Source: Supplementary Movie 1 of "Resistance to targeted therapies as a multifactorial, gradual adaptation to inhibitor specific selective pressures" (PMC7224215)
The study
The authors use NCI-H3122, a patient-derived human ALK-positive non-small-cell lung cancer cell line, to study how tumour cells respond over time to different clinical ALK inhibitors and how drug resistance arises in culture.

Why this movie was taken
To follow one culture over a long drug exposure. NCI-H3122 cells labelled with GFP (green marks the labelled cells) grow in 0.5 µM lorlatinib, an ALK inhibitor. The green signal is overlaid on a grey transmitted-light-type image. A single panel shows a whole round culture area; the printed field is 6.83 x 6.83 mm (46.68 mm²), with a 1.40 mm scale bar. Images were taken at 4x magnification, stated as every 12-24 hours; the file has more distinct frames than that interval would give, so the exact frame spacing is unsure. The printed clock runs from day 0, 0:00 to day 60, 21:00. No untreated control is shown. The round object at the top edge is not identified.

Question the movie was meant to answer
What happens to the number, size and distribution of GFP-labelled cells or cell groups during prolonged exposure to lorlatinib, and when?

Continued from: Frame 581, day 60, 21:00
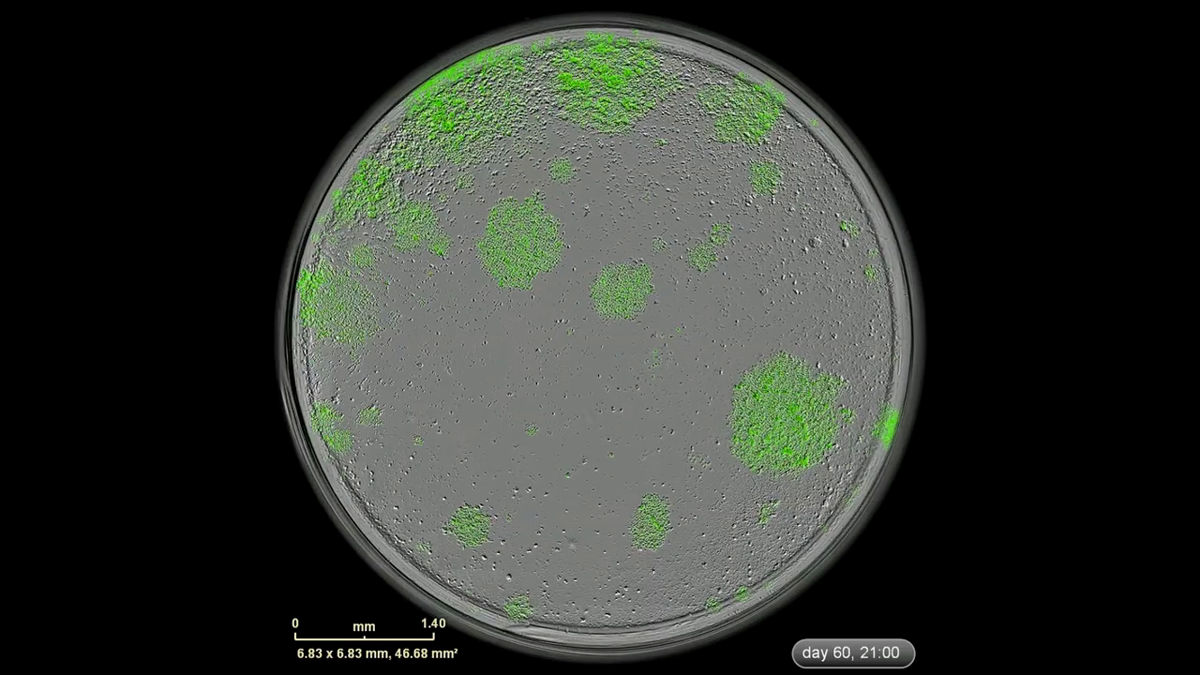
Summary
NCI-H3122 cells depend on ALK signalling for division and survival; in other work, ALK inhibitors silence it, causing arrest and death. GFP reports labelled cells, not ALK activity. Here, about 240 scattered labelled cells and small clumps nearly stalled through day 4. From about day 7 several groups expanded in place, probably by division, while most stayed small or disappeared. By day 20 several colonies were growing, the fastest doubling in area in about three days. Growth later slowed, and outcomes diverged: the upper-right colony and the one below the main colony thinned together at day 35, the first colony to expand collapsed around day 42, and the lower-middle colony lost GFP by day 47 before clearing on day 48. Younger colonies took over from about day 43, one of them on the well's side wall. By day 60, the lower-right colony spanned roughly 1.1 mm, whereas the fast colony had nearly stalled. Abrupt losses of loose cells, probably at medium exchanges on day 5 and then weekly from day 7, punctuated this slower competition between division, death and detachment.

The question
The movie answers this partly. Distribution and group size are clear: many small, scattered groups at day 0 become fewer, much larger colonies by day 60, with bare substrate between them and crowding along the upper and left rims. Days 0 to 4 show the stall, days 7 to 20 selective outgrowth, days 34 to 48 the failure of some colonies, and days 43 to 60 their replacement by younger ones. Labelled area on the well floor rises roughly fourfold between days 20 and 60, most of it by about day 45; after that, colonies still widen but their GFP dims. Labelled cell number therefore probably rises too, but cells were not counted. Without an untreated control, lorlatinib's contribution is unproven, and washing mixes detachment with death. Heritable resistance is not tested.

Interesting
1. Early tolerance did not predict persistence. The first colony to expand was gone by day 48, while late starters grew. Two other colonies lost GFP before their bodies detached, but the main one was still bright when it washed away, so death and weak adhesion may be separate routes to loss. I am confident of the turnover, unsure of its cause. Barcoded lineages, with live death reporters and drug-free controls, would test this.

2. The lower-right colony's radius advanced about 10 µm a day late in the movie, while the similarly dense fast colony slowed. Steady advance suggests division concentrated near the edge; slowing could reflect local stress or returning drug sensitivity. Confidence is moderate for the rates, low for mechanism. EdU and phospho-ERK mapping, plus replating both colonies with and without drug, would help.

3. Younger colonies cluster along the upper and left rims, where displaced bodies settled. Medium exchange may have transplanted viable cells, so separate colonies need not be independent survivors. Confidence is low to moderate, because the rim could favour growth. Multicolour barcoding and cultures without medium exchange, or under gentle perfusion, would distinguish these.

